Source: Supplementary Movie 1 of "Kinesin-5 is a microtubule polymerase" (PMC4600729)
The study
The authors use purified proteins, with no cells. Short stabilised (GMPCPP) microtubule seeds are fixed to a coverslip and extended by adding free tubulin, and growth is watched by TIRF microscopy. They ask how dimeric kinesin motors, mainly an engineered kinesin-5 dimer, interact with microtubule plus ends and whether they affect microtubule dynamics.

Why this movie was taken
It is the kinesin-1 sample, filmed for comparison with kinesin-5. Conditions: 10 µM unlabelled tubulin and 100 nM GFP-tagged kinesin-1 at 32°C. The free tubulin carries no dye, to avoid a high background; GFP on the motor is used to see the microtubules, so brightness reports where motor is bound. Single greyscale panel. The printed clock runs from 0 to 299 s over 300 frames, so about 1 s per frame. Scale bar 2 µm.

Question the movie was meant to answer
In the presence of kinesin-1, how does a microtubule change in length over time, and what shape do its ends have?

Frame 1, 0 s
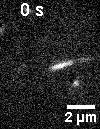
Each microtubule here is a tube of αβ-tubulin that grows from a stabilised GMPCPP seed held on the glass. GTP-tubulin adds to its ends, usually faster at the plus end, and the GTP is hydrolysed within the new lattice. As known from other work, a cap of recently added subunits protects the tip, and its loss triggers catastrophe, with rapid shortening back to a seed that does not depolymerise. Kinesin-1 is a two-headed motor that uses ATP to step toward the plus end. The experiment asks whether, with this motor walking on it, the microtubule still grows and shortens as usual, and whether its tips stay straight or curl, as a baseline for kinesin-5.

At the start, one microtubule has already elongated. Kinesin-1-GFP densely marks a segment of about 1.7 µm, probably the seed, and more weakly a thin extension of about 1.5 µm from one end, probably the dynamic plus end. The seed may be brighter because kinesin-1 favours GMPCPP lattice, though the free extension may also lie higher in the evanescent field. The extension bends only gently, and no curl is resolved at its faint tip. The opposite end shows no clear extension. A separate compact spot nearby may be another short seed. One frame cannot show whether the tip is growing or shrinking.

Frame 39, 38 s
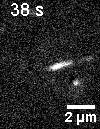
The microtubule keeps its dynamic extension through this interval, with no clear net growth or catastrophe. What changes most is how much kinesin-1-GFP signal comes from the extension, probably because this free, tethered polymer pivots and bends thermally in and out of the evanescent field. Around 10 to 14 s its part nearest the seed brightens, so the strongly marked stretch reaches about 2.3 µm before falling back to about 1.7 µm. Such reversals fit height better than a fixed seed preference as a cause of the extension's dimness, although changing motor occupancy could contribute.

At 32 s the extension is almost lost, yet it is marked again by 34 s. Regrowing 1.5 µm in 2 s would need about 45 µm/min, far above the roughly 1 µm/min typical of 10 µM tubulin, so the lattice persisted throughout. At 38 s its distal part is marked, with a dim gap next to the seed. Small length changes remain hard to measure because the faint tip lies close to the field edge. No curl is resolved there.

A dim patch flickers about 1.7 µm beyond the seed's opposite end, most clearly from about 20 s. It could be a fluctuating polymer tip, a separate fragment or a motor cluster.

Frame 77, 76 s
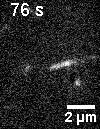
The microtubule persists as an assembled polymer, with no catastrophe and no measurable growth at either end. The extension's faint tip reaches about 0.1 to 0.2 µm farther from about 57 s, but the dense stretch and neighbouring spot shift the same way by 0.1 to 0.2 µm, so this is mostly drift of the whole field. At 1 µm/min, 38 s would add about 0.6 µm, which should have shown, unless the tip grew while lifted out of view.

Kinesin-1 still marks the extension patchily, while the seed and nearby spot both look 10 to 15% dimmer by 76 s. A shared loss suggests focus or illumination change, perhaps some bleaching, more than motors leaving one lattice. The bright part of the seed shifts among regions without a steady march toward the plus end.

The weak patch beyond the seed's opposite end stays on and off to about 65 s, fades, then flashes again at 76 s, about 1.5 µm away. It could be a fluctuating minus-end extension, but a separate fragment or motor cluster is equally possible. The resolved plus-end extension remains nearly straight.

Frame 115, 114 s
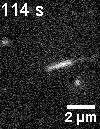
The microtubule stays assembled and shows no catastrophe, while its seed-side end begins to grow. The kinesin-1-marked end opposite the extension is stationary until about 85 s, then advances about 0.3 µm outward by 114 s. That is roughly 0.6 µm/min, slower than I would expect of a plus end at 10 µM tubulin but quick for a minus end. The far boundary of the dense stretch and the neighbouring spot hold their places, so the polymer is lengthening rather than sliding. The newly marked lattice is dimmer than the seed, either because it lies higher or because it carries fewer motors.

The probable plus-end extension still comes and goes in patches, as expected if it moves in and out of the evanescent field. Relative to the neighbouring spot, its faint tip does not advance measurably, although it lies near the field edge. The visible part bends slightly but does not curl.

The off-axis patch brightens strongly at 84 to 86 s and then disappears. About 3 s later a compact patch lands about 3.5 µm from the seed and stays there. They could be the same object, perhaps a short fragment or motor cluster that came loose and rebound, but the jump itself is not seen. Its departure makes a stable minus-end extension unlikely.

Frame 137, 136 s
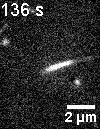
The microtubule is still assembled and lengthening at its seed-side end, with no catastrophe. That end moves about 0.2 µm farther out, mostly by 129 s, and finishes in a faint taper, while the neighbouring spot stays put. Since about 85 s it has gained about 0.5 µm, roughly 0.6 µm/min. The far boundary of the dense stretch does not follow, so tubulin addition is likelier than sliding. The opposite extension appears up to 0.4 µm shorter at 136 s, but it is only dim there, and its tip was near its earlier reach at 132 s.

This rate is fast for a minus end at 10 µM tubulin, and the long extension has shown no measurable growth, so my assignment of the plus end to that extension is now less certain.

The dense stretch brightens by roughly 10 to 15% while the neighbouring spot, averaged over several seconds, hardly changes. Focus alone therefore does not explain it. More kinesin-1 may be binding, or this lattice may have settled nearer the glass. Both ends remain straight, with no curl. An intermittent streak above the distant patch is probably another mobile microtubule.

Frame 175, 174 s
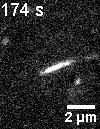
The microtubule remains elongated without catastrophe, and its seed-side end keeps growing. That end advances about another 0.3 µm, roughly 0.5 µm/min, close to its earlier pace, while the far boundary of the dense stretch holds still.

At about 160 to 161 s the newly added lattice swings sideways by about 0.3 µm within a second or so, and its kinesin-1-GFP signal rises sharply to nearly match the older dense stretch. The neighbouring spot does not brighten. The new lattice was probably flexible and unanchored, and has now settled closer to the glass, perhaps held there by bound motors; extra motor binding could contribute. The dense stretch keeps the new angle and a slight bow.

The long extension is marked well again from about 149 s, so its apparent shortening at 136 s was loss of signal; regaining about 0.4 µm in 13 s would require roughly 2 µm/min. Its faint tip now reaches close to the field edge, but slow drift of the whole field accounts for most of that, so growth there is not shown. The seed-side end tapers but does not curl, and the opposite extension bends only gently.

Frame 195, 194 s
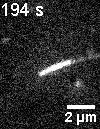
The microtubule stays assembled, with no catastrophe, and the lattice added at its seed-side end now carries dense kinesin-1 right to the tip. The faint taper fills in from about 177 s, and by 194 s the end is bright and blunt. It reaches only about 0.1 µm farther out, so growth has slowed, and some of even this gain may be existing polymer becoming brighter. The neighbouring spot is dimmer at 194 s than at 187 s, so shared focus does not explain this. The end has probably settled nearer the glass, though added motors could contribute. If the stretch is newly grown GDP lattice, its brightness further weakens GMPCPP preference as the explanation for the bright segment.

The long extension fades to roughly half its usual signal around 179 to 181 s and is patchy at 184 s, then is marked from seed to field edge by 187 s. That is too fast for regrowth, so the lattice persisted and moved back into the evanescent field. A diffuse patch hovers about 0.4 µm to the side of its distal part between about 180 and 197 s. By 194 s patch and straight extension are visible together, so the patch may be a separate loose object rather than the extension bending sideways. Neither visible end curls.

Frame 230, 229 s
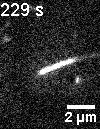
The microtubule stays assembled with no catastrophe, and its seed-side end creeps outward at most slowly. The dense kinesin-1 stretch ends only about 0.1 µm farther out at 229 s than at 194 s, near 0.2 µm/min and well below the pace seen between 85 and 165 s. Beyond it, faint lattice is hinted at from 217 s, and by 223 s kinesin-1-GFP marks a thin taper. This may be new tubulin added at the tip, but older lattice dipping into the evanescent field could look similar. The taper may lie higher, or carry fewer motors; if this is the minus end, motors walking away from it would leave it sparse. It angles slightly off the main axis but does not curl.

The long extension is marked close to or up to the field edge for most of this interval and stays nearly straight. Its tip has probably left view, so growth there cannot be measured.

The neighbouring spot wobbles by 0.1 to 0.15 µm, so it is probably a tethered object, but averaged over tens of seconds it drifts with the far boundary of the dense stretch and still serves as a rough reference.

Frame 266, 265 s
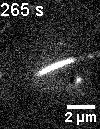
The microtubule remains assembled with no catastrophe, and its seed-side end shows little net growth. The dense kinesin-1-GFP stretch ends at most about 0.1 µm farther out at 265 s than at 229 s. The thin taper beyond it reaches slightly farther at 241 s, almost vanishes at 247 s, then returns to about its earlier reach. The end has nearly paused, and the taper behaves like existing lattice moving in and out of the evanescent field.

The long extension still reaches the field edge. A brighter patch lies on it, near the same place, at 259 and 265 s. Kinesin-1 typically walks at close to 1 µm/s, so this is unlikely to be one advancing motor; lattice dipping toward the glass or a stuck motor cluster fits better. The dense stretch stays slightly bowed, but neither visible end curls.

The distant compact patch dims from about 232 s and is gone by about 244 s. It landed abruptly and stayed for well over two minutes, which fits a bound fragment or motor cluster that came off or bleached. The streak above it is a separate object, probably another microtubule, and remains.

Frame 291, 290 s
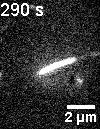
The microtubule stays assembled with no catastrophe, and its seed-side end neither grows nor shortens measurably. The dense kinesin-1-GFP stretch ends there within about 0.1 µm of its 265 s position. The thin taper beyond it is shorter and fainter at 290 s, but this is no more than its usual flicker, so it probably lifted slightly rather than depolymerised.

Summed over the movie, this end has advanced about 1.2 to 1.4 µm relative to the far boundary of the dense stretch, or roughly 0.3 µm/min. That average hides a still first 85 s, a spell near 0.6 µm/min to about 165 s, and slow creep since. Neither the average nor the faster spell settles polarity, and the lack of measurable growth by the long extension while its tip was in view leaves open that this is the plus end.

The dense stretch's opposite boundary lies about 0.1 µm farther out, but the neighbouring spot shifts with it, so the field has drifted. The long extension dims near the field edge around 273 s and is marked again within a few seconds, so that lattice probably persisted. It stays nearly straight, and no curl is resolved at the seed-side end; the other tip is unmeasured.

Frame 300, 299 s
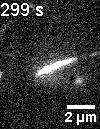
The microtubule stays assembled to the end of the recording, with no catastrophe and no measurable length change in these last 9 s. Any shift of the seed-side end is within its usual flicker. The long extension alternates between near-continuous marking and a dim gap beside the dense stretch, so its lattice probably persists and moves in the evanescent field.

Over the whole movie, the visible polymer lengthens from about 3.5 µm to at least 4.8 µm. Nearly all of the measured gain is at the seed-side end, consistent with net growth there, though some of the late gain may be lattice brightening into view. The dense stretch now spans about 3.0 to 3.2 µm, so it cannot be treated as the seed alone.

Kinesin-1 thus permits persistent, growing polymer and a straight or gently tapered seed-side end, with no curl resolved. Polarity stays unproven, because no motor was tracked walking, and the long extension's tip was faint or out of view for much of the movie. One microtubule without a motor-free control cannot show whether kinesin-1 alters growth or catastrophe rates.

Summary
The microtubule grows by adding GTP-tubulin at its ends, while GFP-tagged kinesin-1 binds its lattice and makes it visible. At 0 s the motor marks a dense stretch of about 1.7 µm and a dimmer extension of about 1.5 to 1.7 µm. I first read these as seed and plus-end lattice, but neither the seed boundary nor the polarity was ever established.

The seed-side end is still until about 85 s, advances about 0.8 µm by 165 s at roughly 0.6 µm/min, then creeps a few tenths farther by 299 s. At 160 to 161 s the new lattice swings sideways and brightens abruptly, probably by settling toward the glass. The long extension flickers as it moves in the evanescent field. Its tip does not advance beyond field drift up to about 170 s, and is afterwards mostly out of view.

No catastrophe is seen. By 299 s the dense stretch spans about 3.0 to 3.2 µm and is much brighter, so kinesin-1 signal has risen along polymer that persists.

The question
The movie answers this partly. With kinesin-1 present, the microtubule shows no sustained shortening, and its visible length rises from about 3.5 µm at 0 s to at least 4.8 µm at 299 s. The seed-side end contributes about 1.2 to 1.4 µm, mostly between 85 and 165 s; compare 0, 85, 136, 165 and 265 s. The dense stretch's other boundary moves only with field drift, so this is lengthening rather than sliding. Some of the late gain may be existing lattice becoming brighter. The growing end is straight, blunt or gently tapered, most clearly at 174, 265 and 299 s, with no curl resolved. In the kinesin-5 movie of the same study, microtubule ends curl strongly and one forms a ring about 1 µm across, which would be easily seen here. The other tip is faint, then out of view. Which end is the plus end is unproven, and a single microtubule without a motor-free control cannot show kinesin-1's effect on growth or catastrophe rates.

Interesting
First, the dense stretch brightens at least 1.5-fold, mainly after about 110 s and with a jump at 160 s, while the neighbouring spot rises only about 10% and the middle of the dim extension hardly changes. The image clips at its brightest, so the true rise is larger. Illumination or focus cannot explain this alone. Kinesin-1 may be accumulating, perhaps cooperatively, as other work reports that bound kinesin-1 promotes more binding to the same lattice (PMC10022682), or the lattice may have settled nearer the glass. I have moderate confidence that both contribute. Tubulin dye in a second channel, with a height-independent illumination control, would separate them.

Second, the dense and dim stretches meet at a fairly abrupt boundary that stays fixed while the dense part outgrows its first extent at its other end. This could reflect lattice state, height, or a second microtubule bundled alongside. The fast-growing end being the dense one also leaves open that it is the plus end. I am confident in the contrast but not its cause. Differently labelled seeds and tubulin, polarity marks and interference reflection imaging could identify it.

Third, the dense stretch takes a new angle and a gentle bow when its end swings at 160 s, and keeps both. Motors attached to both glass and lattice might hold it bent, or it may be anchored in a curved path. Confidence in active bending is low. Swapping ATP for AMP-PNP, or improving surface blocking, would test it.

